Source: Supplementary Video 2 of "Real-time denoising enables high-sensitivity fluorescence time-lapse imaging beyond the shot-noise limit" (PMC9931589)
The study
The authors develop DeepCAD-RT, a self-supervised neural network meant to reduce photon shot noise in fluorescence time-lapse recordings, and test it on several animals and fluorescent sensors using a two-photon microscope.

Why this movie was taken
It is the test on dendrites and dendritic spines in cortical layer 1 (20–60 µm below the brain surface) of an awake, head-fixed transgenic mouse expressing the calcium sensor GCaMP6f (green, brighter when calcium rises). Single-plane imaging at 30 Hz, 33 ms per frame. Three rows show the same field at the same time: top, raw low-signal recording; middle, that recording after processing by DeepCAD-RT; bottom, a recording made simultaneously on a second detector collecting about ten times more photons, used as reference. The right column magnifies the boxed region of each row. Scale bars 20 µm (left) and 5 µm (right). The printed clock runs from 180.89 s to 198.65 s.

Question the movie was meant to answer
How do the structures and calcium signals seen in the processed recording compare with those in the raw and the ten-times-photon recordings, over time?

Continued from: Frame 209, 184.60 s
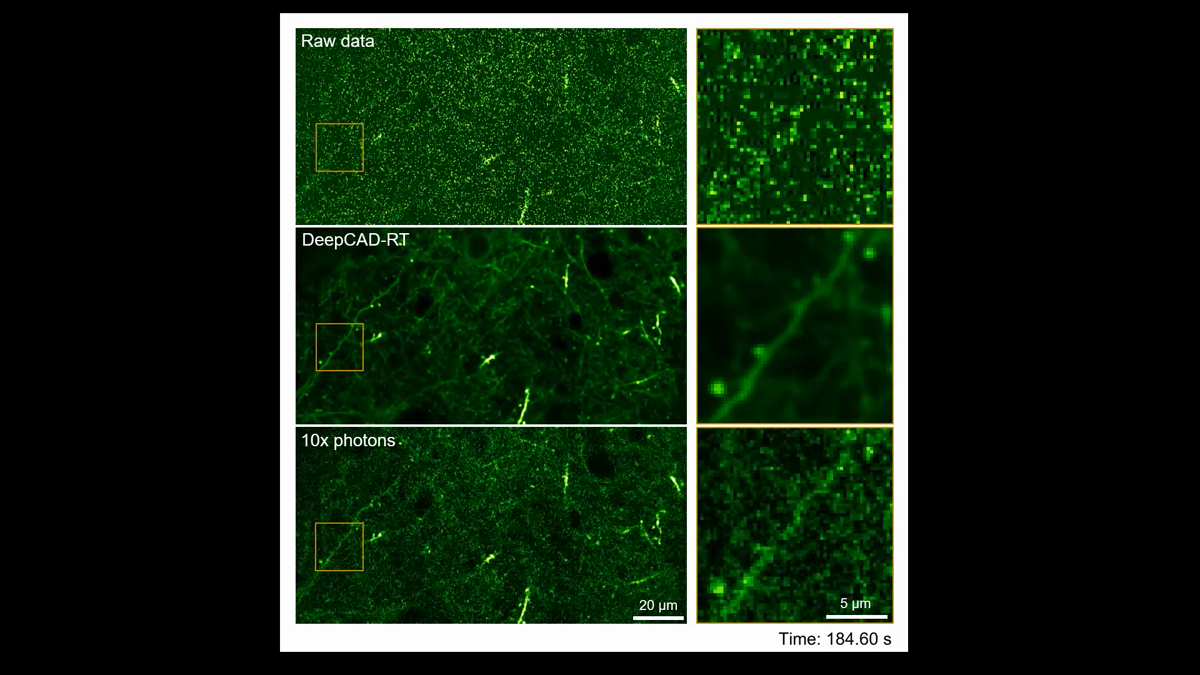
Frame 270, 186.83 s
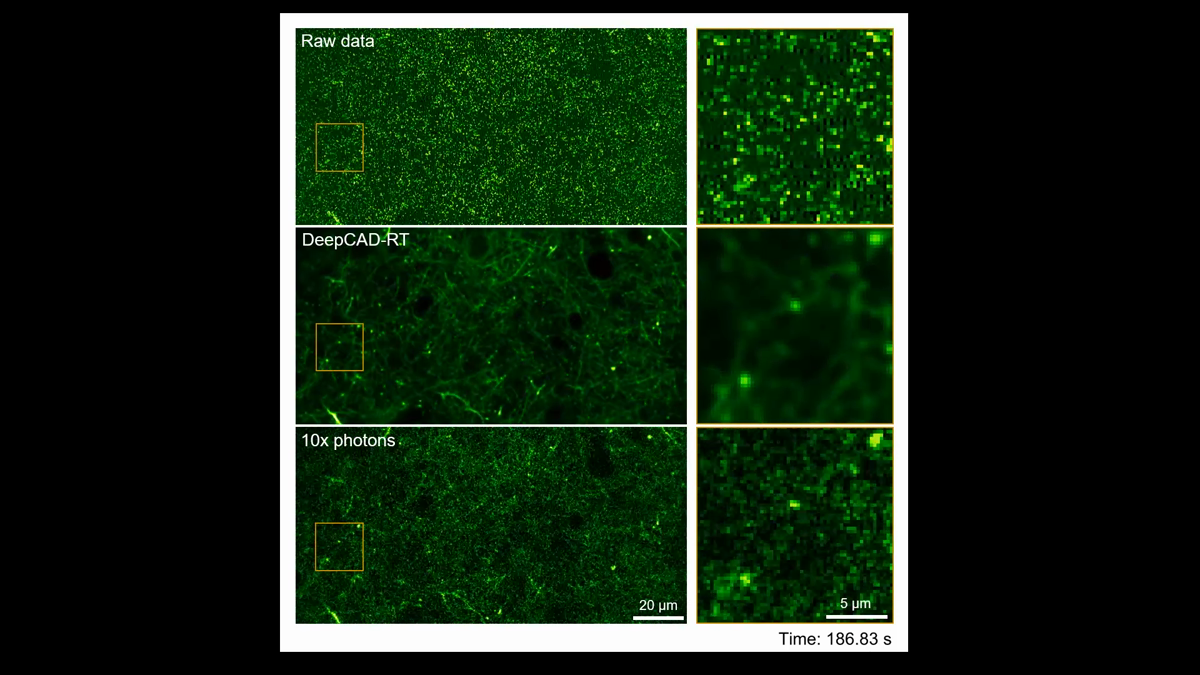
The large head beside the first dendrite now brightens on its own. From about 184.70 to 184.80 s its GCaMP6f signal roughly doubles in the processed and reference rows, then fades over the next few tenths of a second, while the shaft shows at most a faint ripple. Calcium confined to this head fits synaptic input through NMDA receptors on a spine, as seen in single tuft spines in other work (PMC6974354), though a bouton of another cell would look alike. The shaft returns to rest by about 185.3 s, roughly a second after its burst ended; the head keeps a faint trace a little longer.

Elsewhere, the five matched neurites dim by 184.96 s, return together near 185.2–185.3 s and fade by 185.68 s, again with one time course. No sideways shift accompanies this, but a purely axial movement cannot be excluded.

With the shaft dark, puncta light in the box by 186.11–186.47 s. Two of them, both on the dendrite's former path, brighten together near 186.5 s, along with a 3 µm segment that fades by 186.83 s. The reference supports them. They could be axonal boutons or single spines receiving input without a branch spike. A neurite at the lower field edge is now bright even in raw.

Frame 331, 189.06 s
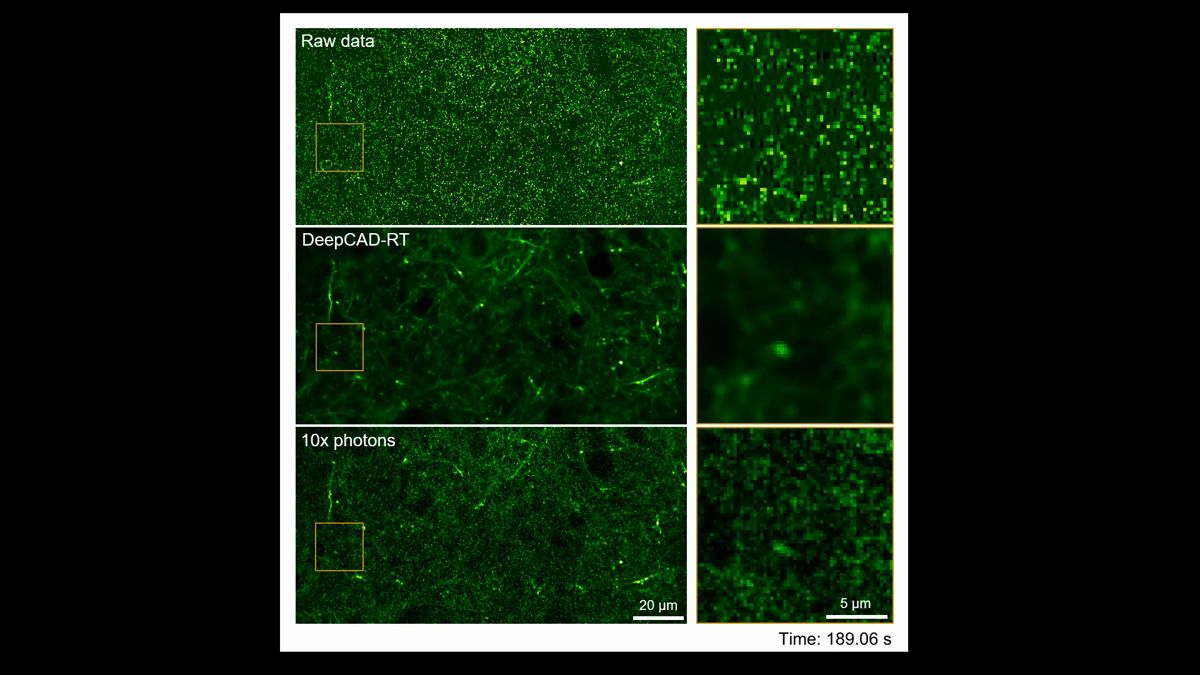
The first dendrite stays at rest while activity passes to other neurites in brief, staggered episodes. One near the lower field edge and one in the opposite upper corner, about 150 µm apart, peak together near 187.06 s and fade. The field is almost silent at 187.55 s; then a branched neurite about 30 µm long near the lower edge, faintly lit at 186.83 s, reloads with calcium by 187.98 s, strongly enough for raw to show its shape. It has largely faded by 188.34 s. Several processes in the upper and lower field load together by 188.70 s and dim as a separate 20–25 µm neurite beside the box lights by 189.06 s. The reference confirms these. Shared input could group them, but so could brief axial movement, although the staggered order fits neural activity better.

In the box, the earlier puncta dim by 187.19 s, so their light was mostly transient, probably calcium. A different one appears by 187.55 s, sags by about 188.7 s and brightens again near 189.0 s. No neighbouring shaft lights, so it may be a bouton or spine with repeated input. The reference supports it clearly at 187.98 s but only weakly at 189.06 s, leaving the second rise less certain.

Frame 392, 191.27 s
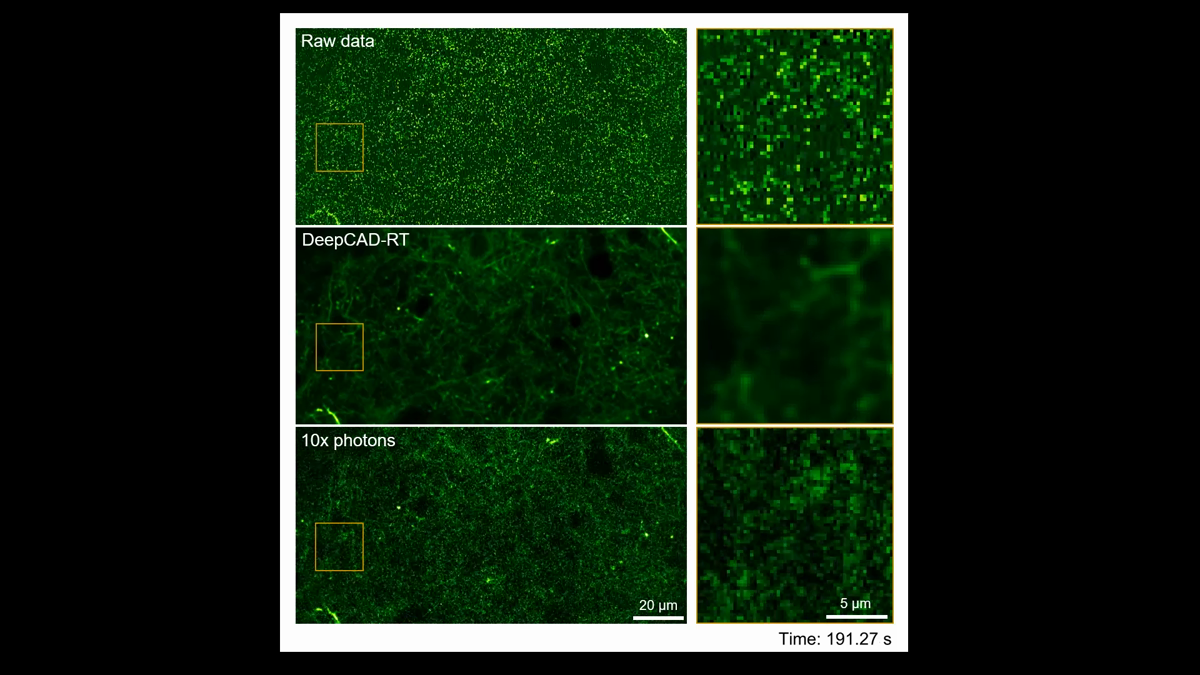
Activity keeps passing between separate neurites, some of which fire repeatedly. The 20–25 µm neurite beside the box climbs in calcium by 189.43 s, dims by 189.79 s, reloads by 190.15 s and is nearly dark by 190.54 s. A neurite at the far edge follows a broadly similar course, with its second rise the larger, whereas upper and mid-field processes lit at 189.43 s do not return with them. Brief axial movement alone therefore explains this poorly; partly shared drive is possible.

In the box, the persistent punctum is gone by 189.43 s, so abundant sensor alone cannot explain its light. An oblique process about 15 µm long lights from about 189.9 s, peaks near 190.0 s and is almost gone by 190.25 s; the reference shows it faintly but along much of its length. This suggests a brief branch spike, but I cannot tell which cell it belongs to.

By 191.27 s, the near-edge and opposite-corner neurites, about 150 µm apart, load together again as they did near 187.06 s, visible even in raw. A short segment in the box also brightens, where a 3 µm segment lit at 186.47 s. The reference shows only diffuse signal there, so the site is real but its sharp outline remains uncertain.

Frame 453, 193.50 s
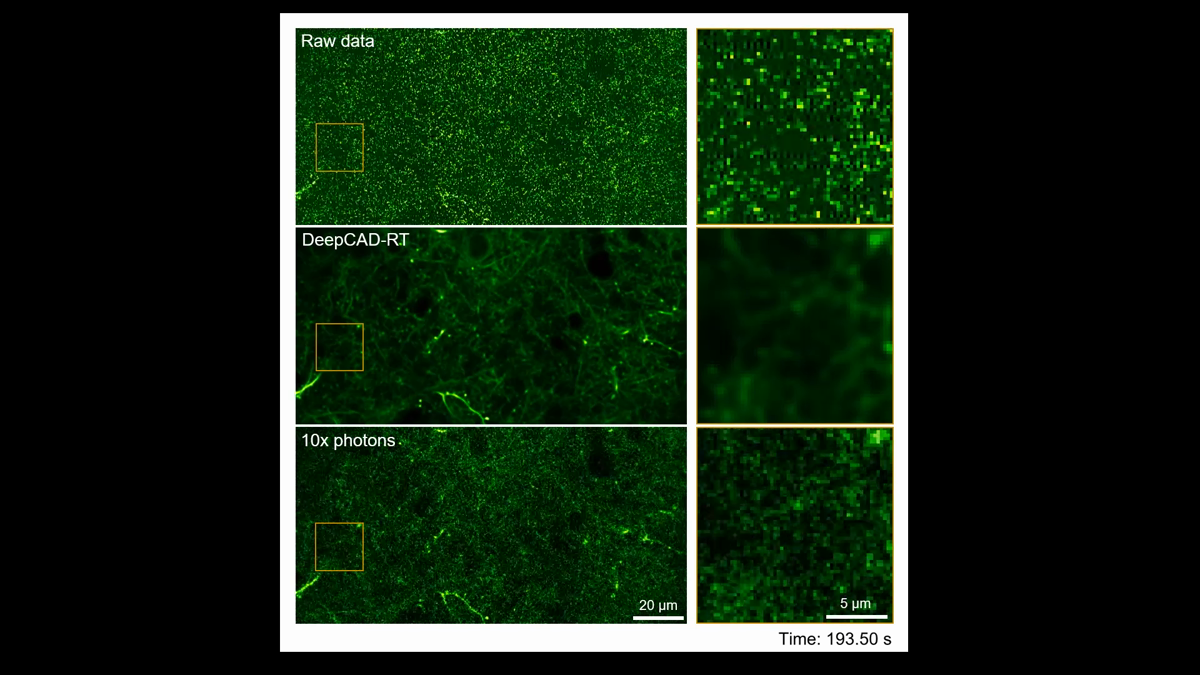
The layer 1 network keeps moving calcium activity among separate neurites, with a denser episode at the end. The two distant neurites lit at 191.27 s dim together by 191.66 s, as they did after 187.06 s, so a shared drive or common cell is plausible despite their separation. Near 191.8–191.9 s the five matched neurites of 184.5 and 185.3 s make a small joint rise, another sign that they form one group. An upper-field process lights at 192.02 s and fades. A short mid-field neurite lights around then too, is down to a few puncta by 192.78 s and brightens again by 193.14 s, consistent with repeated calcium entry. Several neurites on the far side are also strongly loaded at 193.14 s. As they clear by 193.50 s, the branched neurite near the lower edge and another at the near edge load, visible even in raw. These opposite changes argue against focus shift as the sole cause.

In the box, the short segment fades, but its shape remains unverified. A punctum about 1.5 µm wide appears at the corner by 192.78 s and dims by 193.50 s, confirmed by the reference. With no shaft lit inside the box, it may be a bouton or a spine receiving input, though its parent could lie outside.

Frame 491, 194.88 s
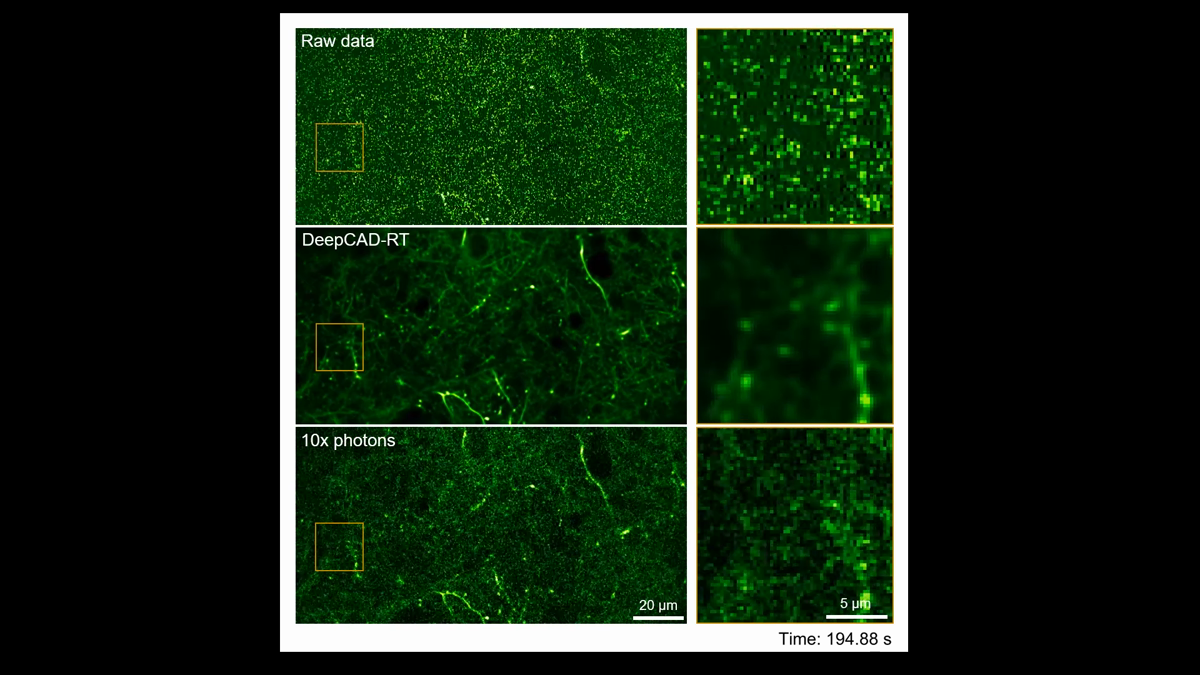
Two sets of neurites that fired together before now do so again, after a lull. The branched neurite near the lower edge fades by 193.73–193.96 s while a thin far-side neurite loads with calcium along about 30 µm, then fades by 194.19 s. After a quieter moment at 194.42 s, the branched neurite reloads strongly by 194.65 s, visible even in raw. In the same frames the five matched neurites of 184.5 and 185.3 s, including those beside the box and toward the upper corner, rise together from about 194.55 s and peak near 194.65 s. Branches of one tuft, or a repeating shared input, fit this better than chance; brief axial movement is not fully excluded.

By 194.88 s those fade and the other set loads. In the box, the second dendrite of 183.58 s reappears on the same path with its heads in the same places, brightening along roughly 10 µm or more. The neurite curving past the dark gap climbs with it frame by frame, as it did then. The pair is therefore probably one cell's branches or two sharing input, and the swellings and heads are stable structures, probably spines. The reference supports the brightest heads and a diffuse shaft; the puncta farther away have weaker support.

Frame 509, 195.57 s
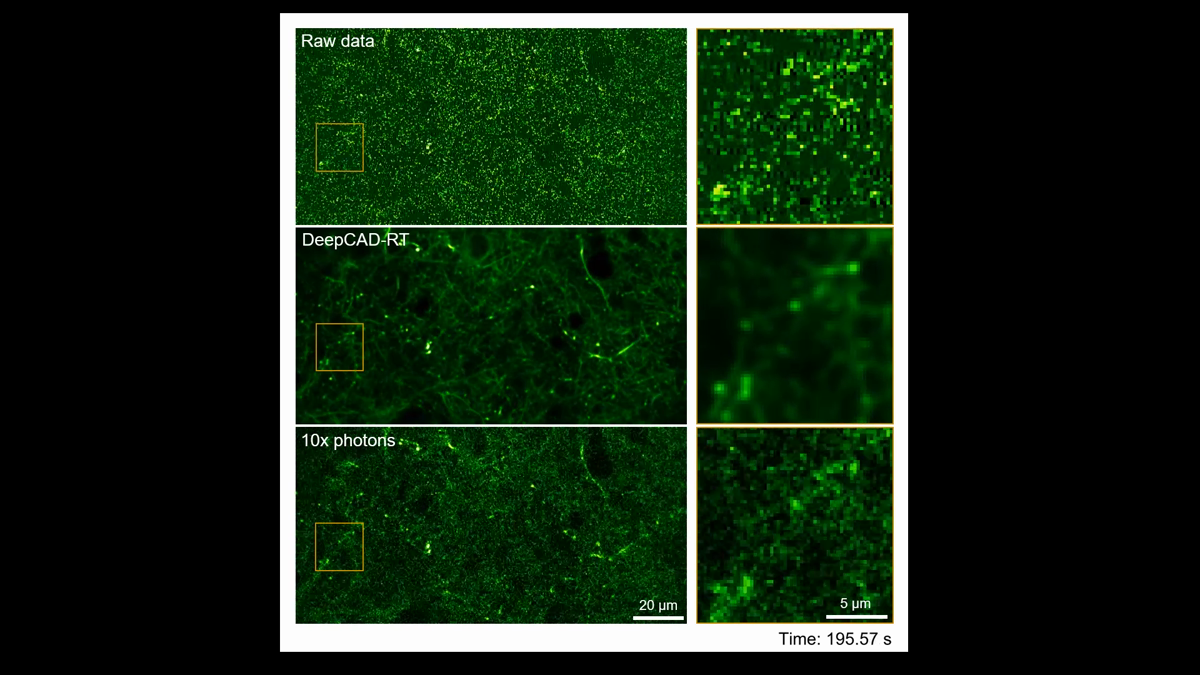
The second dendrite and a neighbouring process in the box load with calcium almost together, then fade. The second dendrite and the neurite past the dark gap both peak near 195.04 s, as another shaft, about 9 µm away, lights with nearby puncta. The reference now confirms the clearest of these puncta, including the two on the first dendrite's path that lit together near 186.5 s. The first dendrite itself stays dark, so these two puncta may belong to the newly lit shaft or to an axon rather than to it. Branches of one dendrite with its spines, or separate neurites sharing input, remain possible.

The second dendrite loses more than half its rise by 195.21 s, the other shaft only about a third, and the neurite past the gap declines over half a second. Different rates within one episode fit calcium clearance better than a movement that hides everything at once. The processed and reference rows fade alike. The branched neurite is dark by 195.21 s.

By 195.57 s others load: a mid-field cluster, a V-shaped neurite of roughly 25 µm and segments near the upper edge, all confirmed by the reference. In the box, two puncta brighten, one visible even in raw, without a clear parent shaft: probably boutons or spines.

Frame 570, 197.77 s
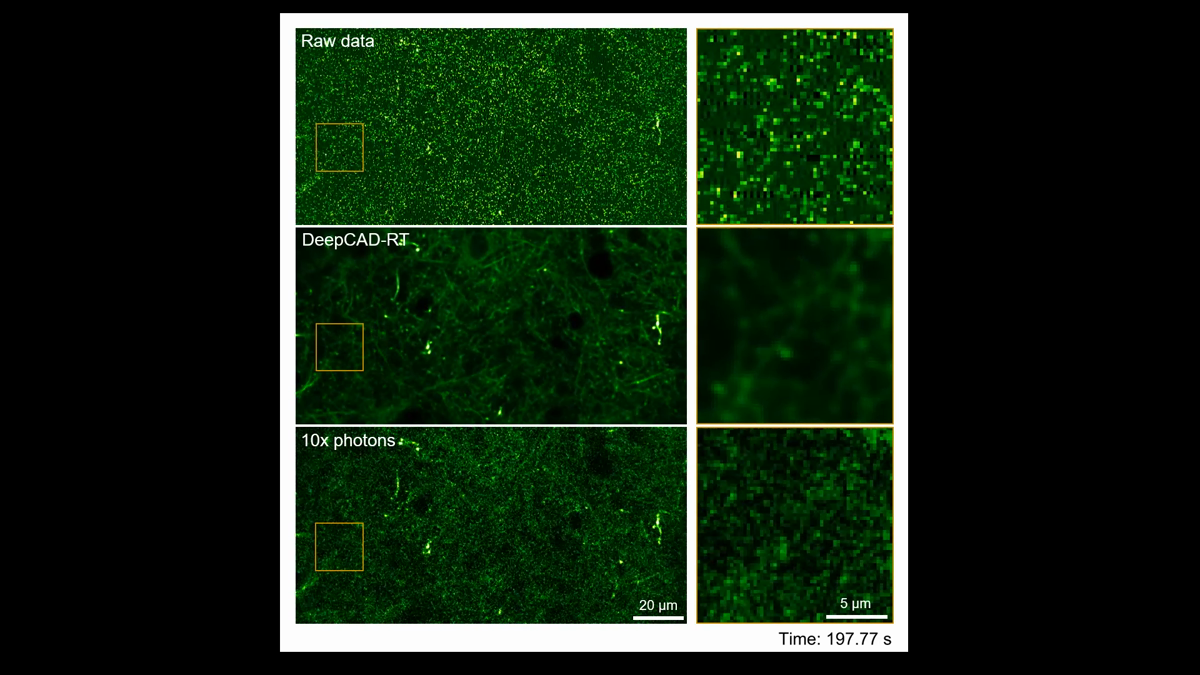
Layer 1 activity rises into another brief, widespread episode, falls nearly silent, then resumes in different neurites. By 196.29 s an upper-edge process, a branched neurite of about 30 µm near the lower edge and another beside the box load strongly with calcium, visible even in raw and confirmed by the reference. All are largely dark by 196.65 s, at a pace close to the first dendrite's time constant of about 0.3 s, so ordinary clearance is enough and axial movement need not be invoked. The near-edge neurite that twice fired with an opposite-corner partner lights here without it, so that pair is not tightly bound. The later neurites then take turns: one at the near edge peaks around 197.41 s and dims as a far-edge neurite of about 12 µm climbs to display maximum. The mid-field cluster goes dark and returns, suggesting repeated activity.

In the box, a forked segment about 4 µm across with rounded heads lights at 197.04 s and is gone by 197.41 s. One head matches a punctum lit at 195.57 s, and segments lit here near 186.5 and 191.5 s too, so the punctum is now more likely a spine on this process, though a varicose axon is possible; the reference shows only a diffuse version.

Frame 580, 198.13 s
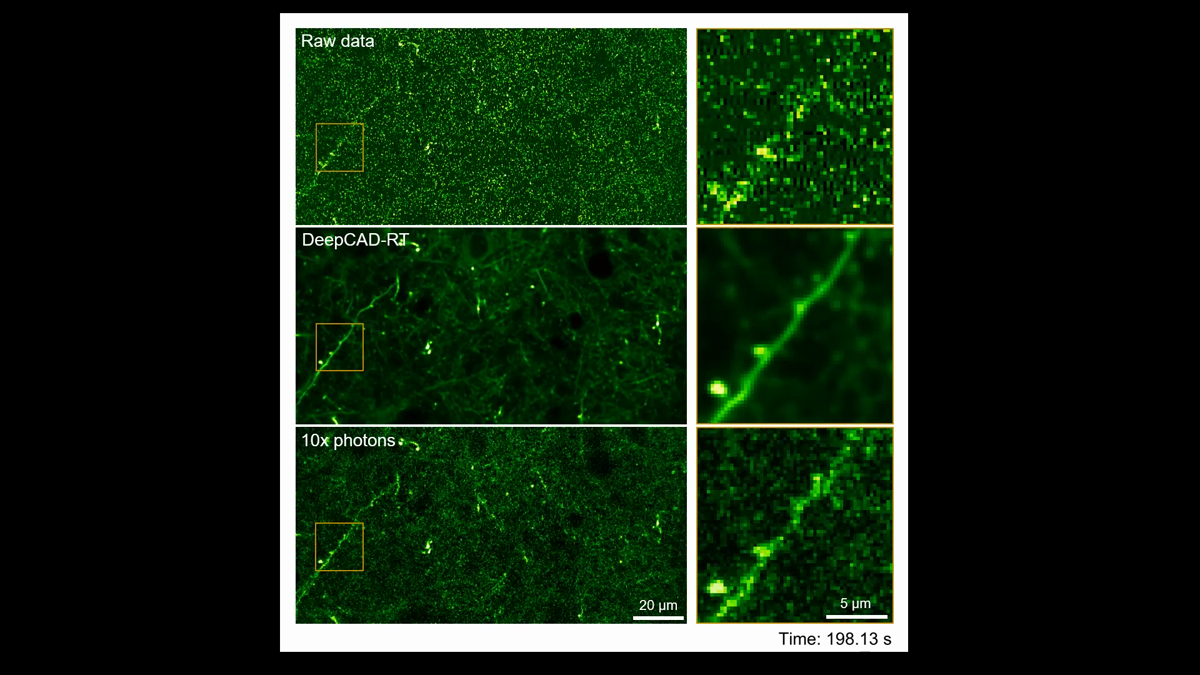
The first dendrite fires again after nearly 13 s without a visible branch-wide event. Between 198.06 and 198.13 s, GCaMP6f reports calcium loading along the same path of roughly 70 µm, with no resolved front, again suggesting a back-propagating or dendritic spike opening voltage-gated channels. The large offset head and the head touching the shaft reappear in the same places in the processed and reference rows, and in the raw box only as a broken pattern. They are therefore stable structures, probably spines. The small opposite punctum is starting to rise in the reference, though hardly yet after processing, and so is the protrusion farther along the shaft, already strong in the reference. Both still keep company with the branch's spikes.

Processing shows the large head faintly by 198.03 s, ahead of the shaft. The reference shows head and shaft appearing together in the next frames, so signal borrowed from later frames explains this better than early synaptic input.

At the dendrite's far end, an upright segment was already lit at 197.77 s while the branch was dark, favouring a separate neurite over a distal continuation. The far-edge neurite dims as a mid-field process and others load, so the whole field is not simply brightening.

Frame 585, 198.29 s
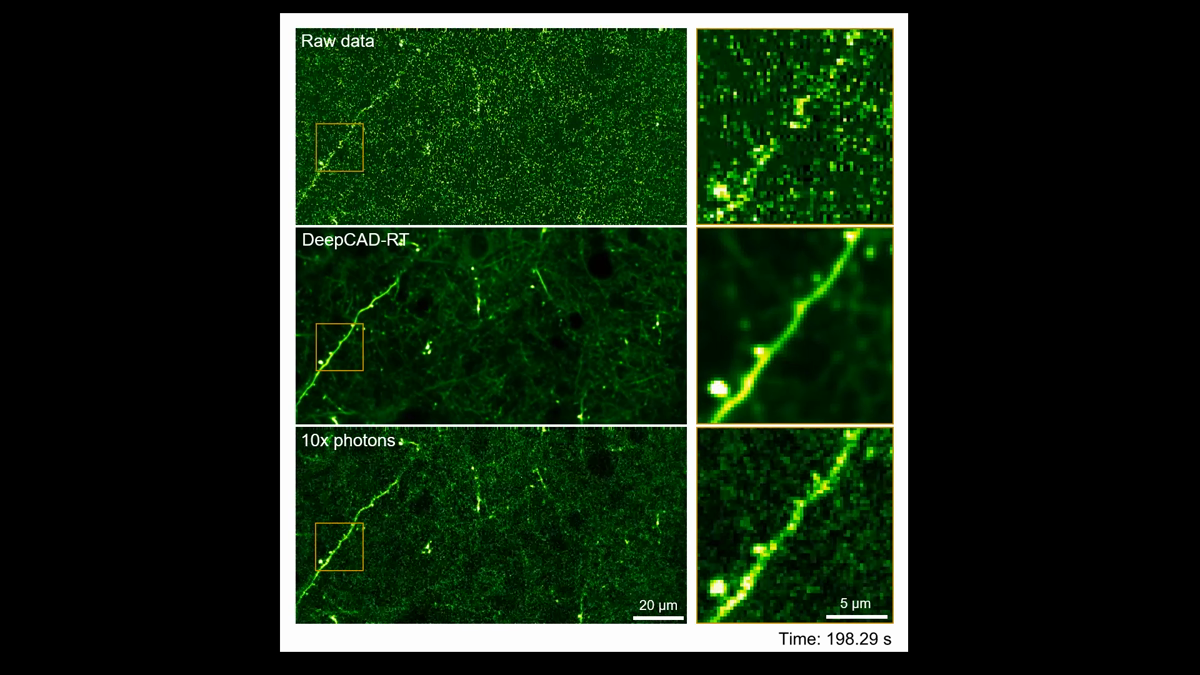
The first dendrite keeps loading calcium from its new spike or burst. GCaMP6f rises along the whole visible branch over the next 0.1 s or so, then nears a plateau by 198.26–198.29 s. The climb is as quick as its earlier two, but the shaft signal reaches only about two-thirds of theirs, suggesting fewer spikes or less calcium entry. Again no front travels along it, so voltage-gated entry throughout the branch remains the likelier cause. The part nearest the large head looks brightest in the processed and reference rows, perhaps from greater entry or simply a thicker, better-focused shaft.

The large head reaches display maximum and the touching head brightens too, as expected of spines joining the event. The small punctum across the shaft has now risen with the dendrite for a third time, about equally in the processed and reference rows, which makes a spine of this branch the likely reading. The farther protrusion is clearer in the reference than after processing, so a small head can be under-reported.

The upright segment at the far end fades as the dendrite loads, further favouring a separate neurite. A mid-field process and another of about 12 µm brighten while the far-edge neurite dims further. Raw keeps only a broken shaft.

